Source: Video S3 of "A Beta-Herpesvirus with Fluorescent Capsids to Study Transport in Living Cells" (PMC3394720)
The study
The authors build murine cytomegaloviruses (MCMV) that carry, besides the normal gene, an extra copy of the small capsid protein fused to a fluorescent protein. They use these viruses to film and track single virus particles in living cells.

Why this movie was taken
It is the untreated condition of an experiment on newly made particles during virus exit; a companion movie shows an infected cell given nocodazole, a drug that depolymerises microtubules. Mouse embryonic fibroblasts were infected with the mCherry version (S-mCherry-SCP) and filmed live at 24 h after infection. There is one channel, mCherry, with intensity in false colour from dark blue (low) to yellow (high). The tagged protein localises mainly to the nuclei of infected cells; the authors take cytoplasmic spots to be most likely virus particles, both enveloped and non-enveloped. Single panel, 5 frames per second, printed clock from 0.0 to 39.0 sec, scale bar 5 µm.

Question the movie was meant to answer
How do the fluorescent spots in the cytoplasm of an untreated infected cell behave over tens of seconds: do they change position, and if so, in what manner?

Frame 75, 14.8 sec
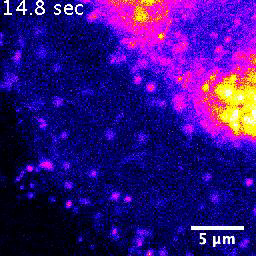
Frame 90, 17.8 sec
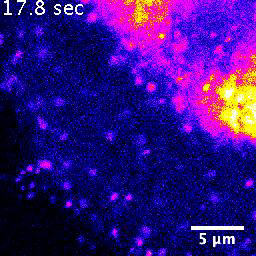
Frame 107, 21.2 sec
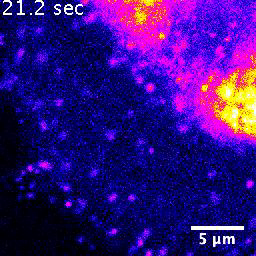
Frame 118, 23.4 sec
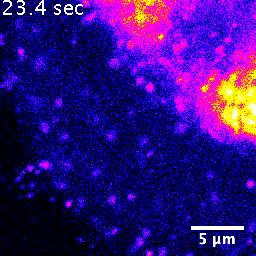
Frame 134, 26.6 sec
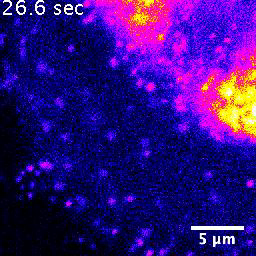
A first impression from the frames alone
A compact particle keeps returning to the same diffuse neighbour, which itself shifts as if coupled to it. Seen: the compact particle appears beside a broad, dim spot at about 15 s and moves off toward the nuclear side. It then merges with and parts from that same spot several times (about 27.8, 32.6, 35-36 and 37.6-39 s), often with faint stretched signal between them. The diffuse spot held its place until about 16 s, then shifted by roughly half a micron toward the compact particle by about 19 s. The notes treat the shuttling as one particle with opposing motors or a tether; the shared behaviour suggests the two form one system. Inference: a virus-carrying vesicle may be tethered to a larger compartment, a membrane tubule may be pulled out and recoil, or a capsid may be repeatedly contacting a membrane where it could be enveloped. Two unrelated particles crossing in projection remain possible.

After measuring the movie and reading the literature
Virus particle lingers beside a moving dim spot
In one infected cell, a small virus-like spot stays for about 24 seconds within roughly 0.5 to 1.6 micrometres of a broader, dimmer spot and comes close to it repeatedly, but the dim spot was already moving on its own beforehand and the film cannot show that the two are joined.

What this movie cannot settle comes first: one pair, in one plane of one cell, with only capsid protein labelled. Contact, depth and membrane identity are untestable here. My own tether test turned out weak on re-checking: once the model is refitted, a faint injected bridge is not recovered, and in the reader's merger windows not even a strong one is. A tether is therefore unproven, not excluded.

The scene itself is real. In cells making new cytomegalovirus, a compact spot arrives from the left at about 15 s and stays 0.5-1.6 µm from a broader dim spot until the end, median 1.1 µm. It crosses below 0.75 µm five times; if a clear parting is required between approaches, twice. The dim spot does shift about 0.5 µm toward it between 15 and 19 s.

The key correction is that the dim spot was not a resident that reacted to a visitor. It had itself come about 2 µm from the nuclear side in the first 7 s and then backed up about 0.7 µm, all before the compact spot was near. It was still only from 9 to 16 s, so its later shift needs no coupling.

The stretched signal is partly processing. The stacks were Kalman filtered, both movies show the lag, and a simulated jump through that filter grows a bridge. Un-filtering makes the fast-moving spot rounder in 16 of 23 frames, though some elongation remains.

Do the two move together? One analysis gave a modest negative correlation beyond a time-shift null. It depends on window and tracker, running from -0.33 to +0.45 in subsets. Five crossings sit at the edge of the null. Against my reading, repeated approach looked uncommon among neighbouring pairs, 1 of 27 untreated and 2 of 45 nocodazole, but that survey missed the target pair too.

The account I favour, at about 60% and by inference, is two independent cargoes moving back and forth in one small region, perhaps along a shared structure: a faint haze was there from the start. Intermittent real contact has about 25%, a lasting tether about 10%.

The source paper gives pooled mobility only. Figure 7 appears to plot the compact particle before this encounter; Figures 5, 8 and S3 do not address it. The nearest opened work, on HSV-1, already reports capsids that joined, left and re-joined membrane compartments, in two colours (PMC3069030). What is left as new is a single unlabelled candidate, of low interest.

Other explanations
1. Intermittent real contact between a capsid or virus vesicle and a larger compartment, no lasting tether: about 25%. For: two to five approaches and long joint dwelling. Against: prior independent motion of the dim spot, no method-robust coupling. Needs a membrane label and z; cannot be run here.
2. Lasting tether or membrane tubule with recoil: about 10%. For: nothing direct; not excluded, because a faint or unlabelled tubule is below my test's power. Against: no midpoint excess found; separation is 1.6 µm on independent arrival and again about 1.4 µm at the end.
3. Secondary envelopment at the dim spot: under 5% as a demonstrated event; untestable without an envelope marker.
4. A different particle at each return: under 5%; the track is nearly continuous except frames 176-179.
5. Stage drift: rejected on 3 of 3 steady reference spots, median 36-80 nm per 3.2 s, ending within about 1 px of start.

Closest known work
Nearest, opened by keyword: PMC3069030, HSV-1 VP26-GFP capsids and APP-mRFP membranes in live cells. Particles 'sometimes join and separate from APP', some 'joined, left, and re-joined' the structures; back-and-forth motion, pauses, and elongating APP compartments. Same: repeated joining and leaving during exit. Differs: alpha-herpesvirus, two colours, compartment identified. Left as new: at most one unlabelled, single-colour candidate in a beta-herpesvirus.
PMC9352052 (opened by keyword): HCMV dual-colour capsid/gM imaging and multiviral bodies, a possible identity for a broad dim spot; no approach-and-part cycles in the passages read.
PMC11430300 (opened by keyword): HCMV envelopment at endocytic membranes, WGA labelling with light microscopy and TEM.
PMC10662051 and PMC12937800 (abstracts only): reversals and pauses of single vesicles.

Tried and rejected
Tether absent: my first claim, withdrawn, because refitting after injection shows low power. Stretch wholly an artefact: narrowed to partly, since aspect ratio falls to 1.54 but not to the slow-frame 1.39. Positive co-movement: not found overall, though one window gave +0.45. Negative co-movement: significant by one test and beyond 204 of 204 other mobile pairs at 0.8 s, but those pairs used another tracker, and the value does not hold across windows and methods. Fit crosstalk simulated: -0.20 to +0.05 with a fixed dim spot, -0.17 to +0.35 with a time-shifted one. A nocodazole pair at 0.49 µm gave -0.42 to -0.75, perhaps from overlap. Re-approach is common: not supported by the survey (1 of 27; 2 of 45), which itself missed the target pair. Repeated frames: none. Brightness not used: false-colour, bleach-corrected, compressed.

